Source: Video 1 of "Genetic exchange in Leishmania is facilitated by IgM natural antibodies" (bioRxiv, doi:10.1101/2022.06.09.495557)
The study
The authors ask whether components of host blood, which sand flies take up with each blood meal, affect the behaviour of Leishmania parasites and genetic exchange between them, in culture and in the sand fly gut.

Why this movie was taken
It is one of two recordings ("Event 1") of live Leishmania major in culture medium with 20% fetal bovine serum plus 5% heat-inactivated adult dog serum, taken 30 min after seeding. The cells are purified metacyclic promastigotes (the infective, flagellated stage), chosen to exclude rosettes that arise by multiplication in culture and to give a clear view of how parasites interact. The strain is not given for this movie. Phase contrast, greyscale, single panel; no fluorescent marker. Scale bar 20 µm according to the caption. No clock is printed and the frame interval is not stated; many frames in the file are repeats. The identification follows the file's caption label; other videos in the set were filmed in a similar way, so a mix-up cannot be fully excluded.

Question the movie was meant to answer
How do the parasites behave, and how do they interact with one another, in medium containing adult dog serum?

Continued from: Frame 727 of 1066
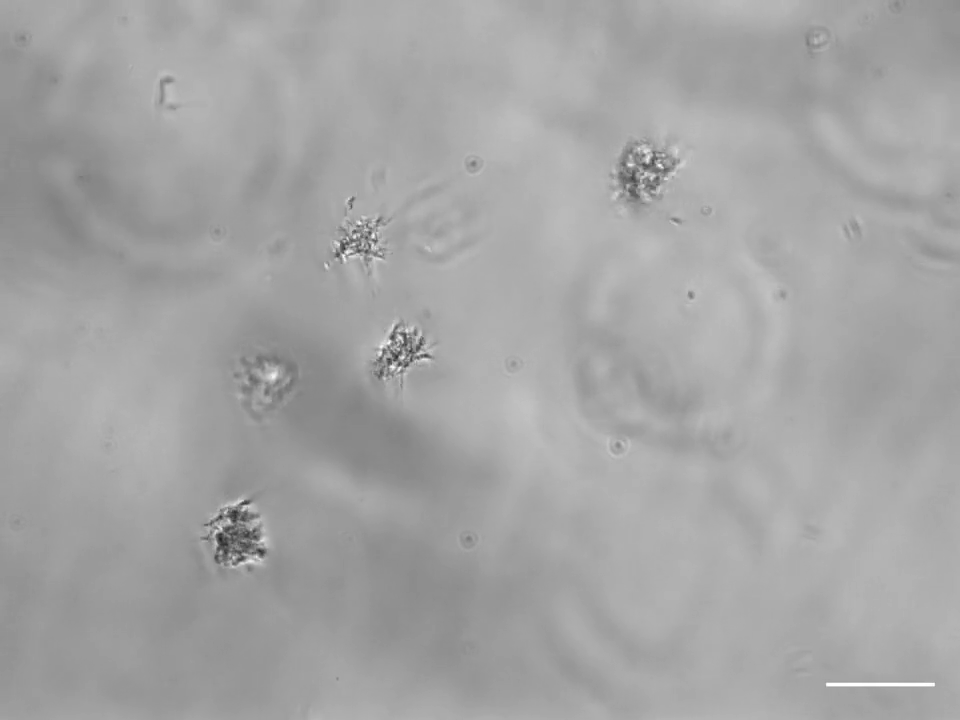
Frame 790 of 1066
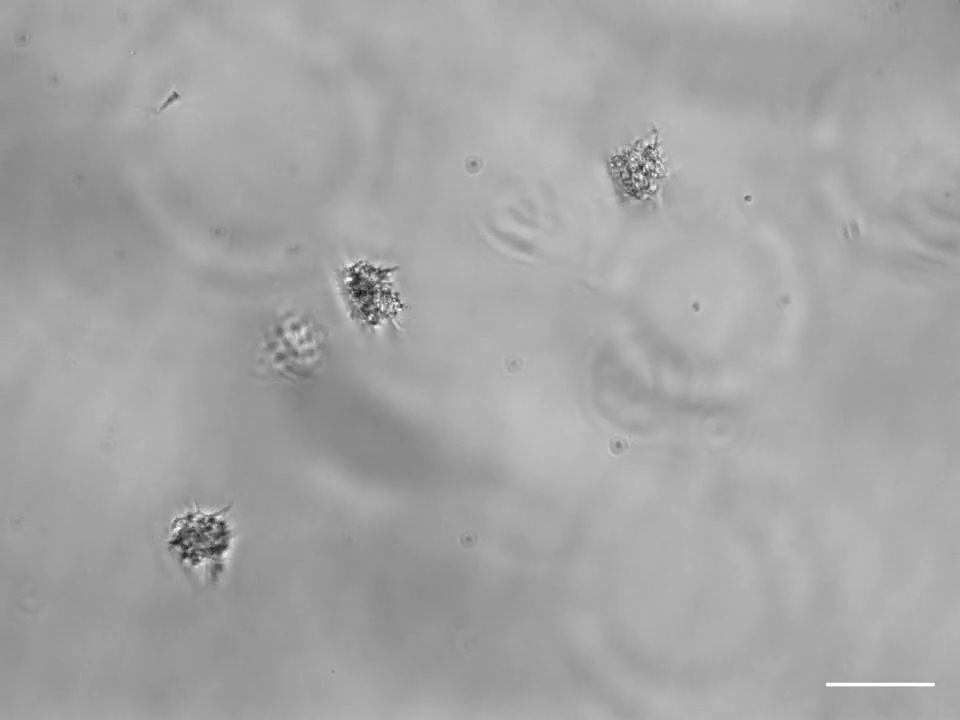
The central and uppermost clusters meet and join, a second direct capture of one parasite group by another, and this time the first link is visible. Each travels about two body lengths of a free promastigote toward the other. At frame 741 several fine strands, probably flagella or cells held by their flagella, span the remaining gap; by frame 745 the gap has closed and the packed bodies touch at a narrow waist. Long flagella would let a cluster catch another beyond the reach of its cell bodies, and sticking or pulling strands could then draw the two together, though their motion alone could also close the gap. The waist fills by frame 759, and the joint body shortens by about a third into a compact, dense mass by frame 790. As with the first merger, this fits surface bonds that form on contact and let cells rearrange; it shows adhesion, not cell fusion. Both clear contacts have held, so meeting is probably the limiting step, not sticking.

The slender body on the uppermost cluster's far side is hidden near frame 739 but is seen again through about frame 749, after contact, so it was more likely anchored than escaping. A blurred cluster nears the new mass, still at another depth. The left cluster travels nearly two body lengths away, while the earlier merged mass wanders out and back. The probable attached pair turns and changes shape almost in place, active without being captured.

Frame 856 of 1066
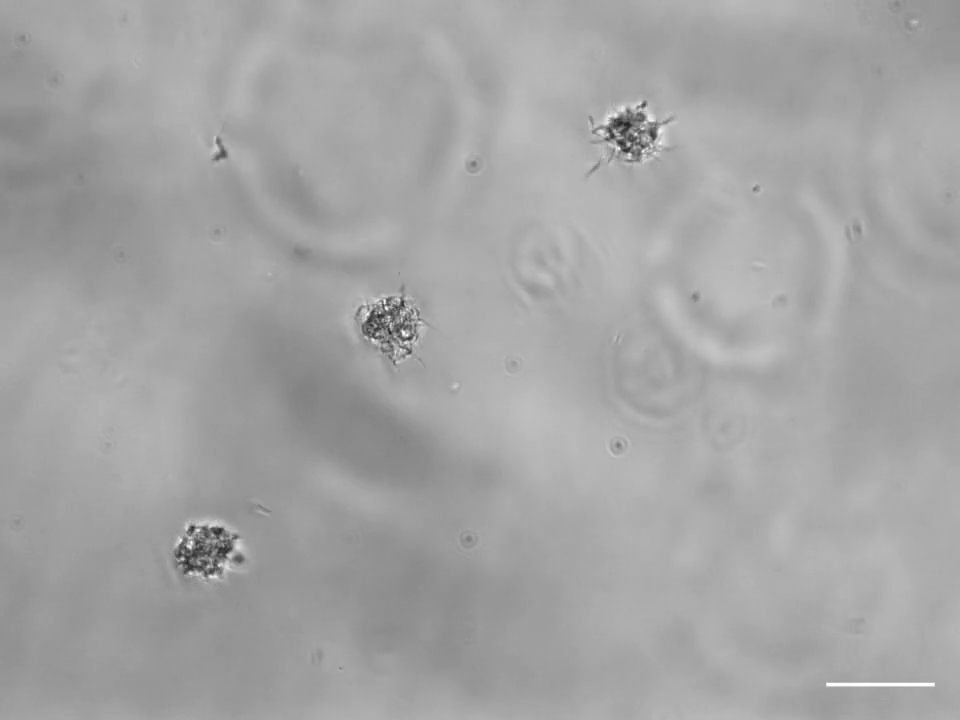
A third group of parasites is probably captured. The blurred cluster beside the newly joined central mass sharpens as it approaches, evidently nearing the same depth. Their centre-to-centre gap narrows from about four and a half to three body lengths of a free promastigote by frame 812. From about frame 811 to 819 a dark strand, probably a flagellum or a cell held at its ends, reaches from the central mass to the newcomer while the gap closes; they touch by frame 821. By frame 823 the central mass has a lobe where the newcomer was; by frame 845 it is rounded again, and nothing re-emerges by frame 856. Strand first, then lobe, then compact body repeats the previous merger and fits surface bonds that yield as cells rearrange. The final body is not clearly larger, however, so part of the newcomer may be hidden in depth.

The left cluster probably loses a cell. A slender body lies against its lower edge through about frame 813, shifts outward by 821, is clear of the cluster by 825, and then swims away and turns. Single parasites can thus apparently leave the rim, although one passing beneath the cluster is possible. The earlier merged mass elongates around frames 823–834, then rounds up with anchored cells or flagella splayed, keeping its bonds intact. The probable attached pair, with two or more segments clearly at an angle at frame 823, wanders about three and a half body lengths, still uncaptured.

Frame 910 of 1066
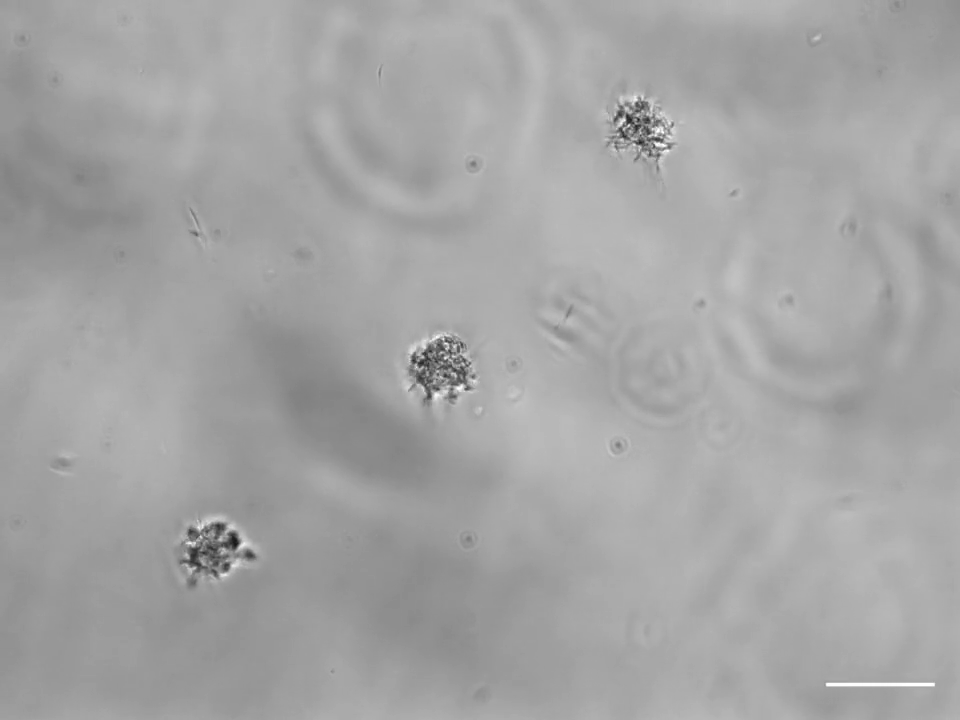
The bonds between clustered cells hold while no new joining occurs. All three clusters in focus stay whole through frame 910 and no captured group re-emerges, which supports lasting adhesion. The middle cluster loses its ragged projections, is rounder by frame 874 and stays compact, probably as bound parasites shift and gain contacts, though turning could hide projections too. It travels about three and a half body lengths of a free promastigote on a curving path, yet its distances to the other two are almost unchanged, so there is no sign of attraction. A blurred cluster moves similarly, leaving a local current possible; the other two clusters hardly make net progress.

The probable promastigote that left the edge of the left cluster swims past that cluster and off, covering about ten body lengths. Outpacing every cluster in focus fits the idea that opposed flagella largely cancel within clusters. If it really came loose, attachment at the rim can be reversed and leaves the parasite able to swim; it also passes near the cluster without being recaptured. The bristling cluster's long projections change sides but remain anchored, and the plump edge body stays attached.

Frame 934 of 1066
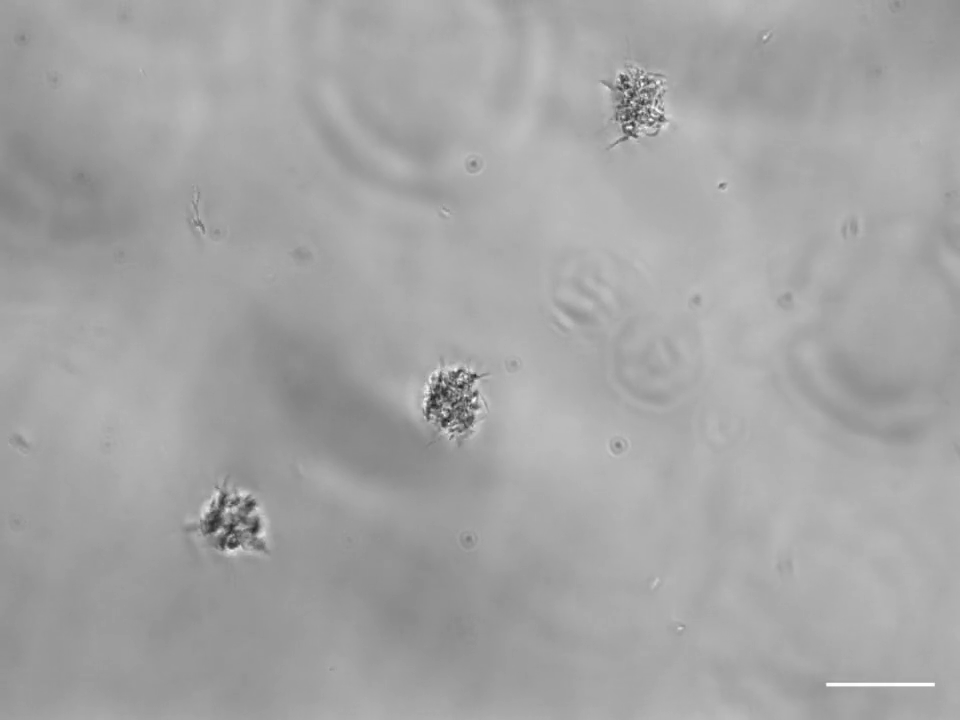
A single parasite is probably captured by the middle cluster, suggesting that clusters can grow one cell at a time as well as by joining with other clusters. A slender body, probably a free promastigote, leaves its place between the clusters and approaches the middle one, blurring around frames 918–922. A thin thread lies at the cluster's edge by frame 926, and a pointed projection stands there at frames 930–934. This fits a swimmer being tethered by one end, by its flagellum or body, but the blur means it could have passed at another depth while a resident cell swung outward.

Another probable promastigote swims about seven body lengths through open space uncaptured, again outpacing the clusters. The lower-left cluster moves mainly before frame 918, the middle one travels steadily toward its level, and the upper one moves away mostly after frame 918. Such different headings and timing weaken a shared current and favour flagellar propulsion. All three stay whole. At the lower-left cluster's rim a slender body swings outward, hangs by a thread near frame 929 and then draws to another side, as a parasite anchored by one end would.

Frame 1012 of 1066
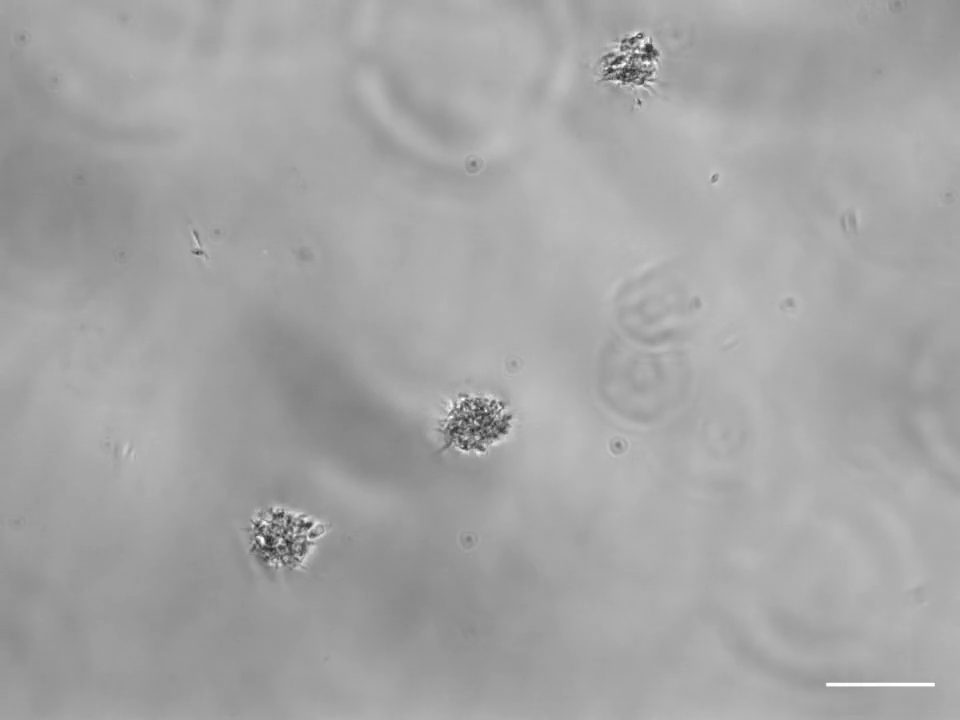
The clusters keep their cells but make no clear new capture, so growth again seems to wait on encounters. The lower-left cluster travels about two and a half body lengths of a free promastigote, mostly after frame 973, narrowing its gap to the middle one by about a tenth. The middle cluster changes course, and the upper one goes sideways before moving away, widening their gap by a similar fraction. These turns fit shifting flagellar pull better than a steady shared current. Two blurred bodies, probably clusters, draw closer in projection, but contact between them cannot be judged out of focus.

The upper cluster gives the clearest hint of tethering: at frame 999 a slender body hangs from a bent thread, and at frame 1012 a small body remains below the edge on a fine thread. It is probably a promastigote held by its flagellum, though it could be working loose. The middle cluster becomes angular and spiky, then a compact oval, so its probable new recruit can no longer be followed. A probable free promastigote keeps turning and swimming, uncaptured, and the probable attached pair turns too, its segments clearly at an angle around frames 955–995.

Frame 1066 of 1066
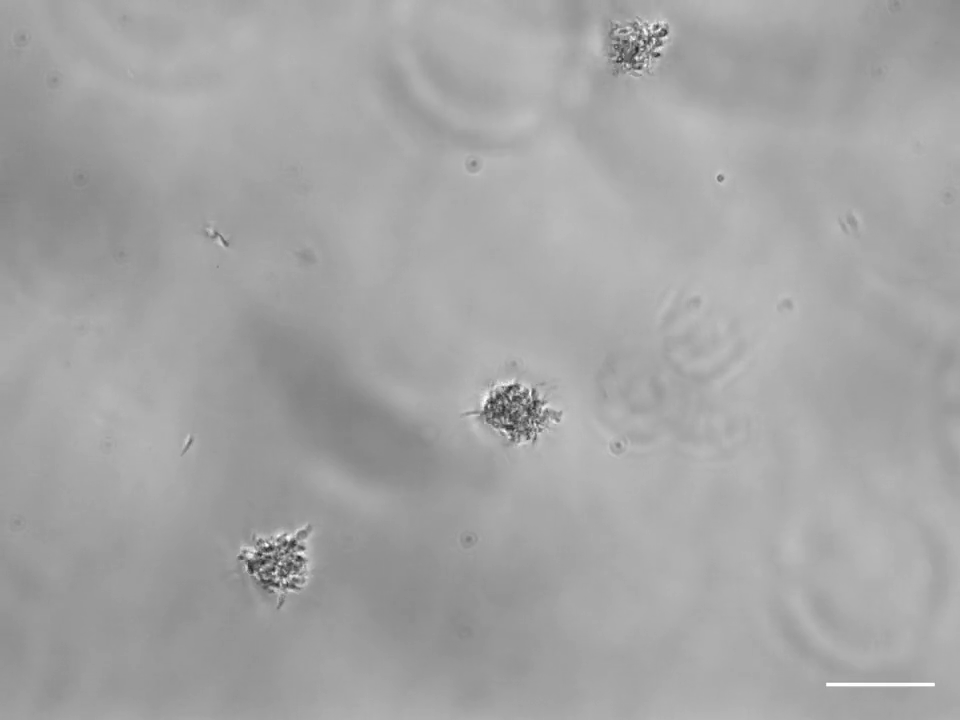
The parasites end the movie still bound in clusters that wander without joining. The middle one travels about two body lengths of a free promastigote away from the lower-left one, which moves outward early, then drifts sideways; their gap widens by about a quarter, so the earlier narrowing led nowhere. The plump edge body becomes a teardrop on a narrow base and shifts around the rim, still anchored, through pivoting or turning. The upper cluster's tethered body is no longer distinct, leaving release or retraction open. Three blurred clusters overlap only in projection. One probable free promastigote turns, briefly looks like a dot, probably end-on, and swims off uncaptured. The T-shaped body near frame 1030 is the same probable pair of attached cells that has kept its joint since it came into view, so even two parasites can stay linked while moving.

Overall, two clear mergers and one probable third held while flagella apparently kept working, and one cell probably left a rim. Adhesion by multiple yielding bonds, possibly antibody bridges, fits best, but without a serum-free comparison this movie cannot assign the cause to dog serum or show genetic exchange.

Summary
Metacyclic promastigotes stick together in medium containing dog serum, while their flagella apparently keep beating. By frame 1, 30 minutes after seeding, most recognisable in-focus parasites are in five bristling clusters, so the movie misses how these first formed. Two clusters join by frame 17 and round into one compact mass by frame 34. The central and uppermost clusters are linked by fine strands at frame 741, touch by 745 and are compact by 790. A third group, also reached by a strand from about frame 811, probably joins them by frame 845, and a single cell perhaps between frames 918 and 934. One cell probably leaves the left cluster around frames 815–825.

Between these events the clusters wander separately, often approaching and parting, as around frames 295–331. Their displacements are at most weakly correlated, which favours flagellar propulsion over a shared current, though currents at different depths remain possible. Bound cells seem to pivot and splay at the rim without breaking the clusters apart. Probable free promastigotes, and one probable attached pair (frames 671–1066), stay uncaptured. Yielding surface bonds, possibly antibody bridges, would explain this. The frame interval is unknown, so real durations cannot be given. The bar, captioned 20 µm, probably represents 50 µm: at 20 µm free bodies would be only about 4 µm long, so clusters are probably about 25–33 µm across.

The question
In this medium, parasites gather into lasting clusters that move, reshape and grow mainly by joining with other clusters. The movie answers the descriptive question partly. Frame 1 shows clustering; frames 1–34 and 737–790 show clear joining; frames 811–845 show a probable third case. Near-misses (frames 295–331 and 532–604) suggest chance meeting rather than attraction. Capture of single swimmers (frames 918–934) and loss of one (frames 815–825) are only probable.

Alone, this movie cannot show whether dog serum causes the clustering, because it starts after clusters exist. The study's companion recordings at 30 minutes without dog serum (Supplementary Videos 6 and 7, the latter of stationary-phase cells) show mostly separate swimmers and no such bristling clusters, which supports an effect of the serum. The study's supplement names IgM as the clumping factor; this movie cannot identify the binding molecule, and shows neither membrane fusion nor genetic exchange.

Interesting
1. Joined clusters round up, clearly at frames 17–34 and 748–790. Bonds may break and re-form while beating flagella help cells gain contacts, making a cluster behave somewhat like a droplet. I am fairly sure of the rounding, not the mechanism. Compare motile with paralysed parasites, and whole antibody with single-armed Fab fragments from the same serum.

2. Clusters seem to propel themselves, but more slowly than some free cells (frames 856–934). Opposed flagella may largely cancel, leaving a net pull that brings clusters together. I am moderately sure. Track clusters in three dimensions with tracer beads, and test flagellar mutants.

3. Fine strands bridge two clusters before their bodies touch (frames 741–745 and 811–821), and single cells hang by a thread (frames 929 and 999–1012). Flagella may make the first contact and help draw parasites in, while some cells at the rim come loose. I am fairly sure of the strands, unsure that they pull. Label flagella, bound IgM and lipophosphoglycan, then film contacts at higher magnification.

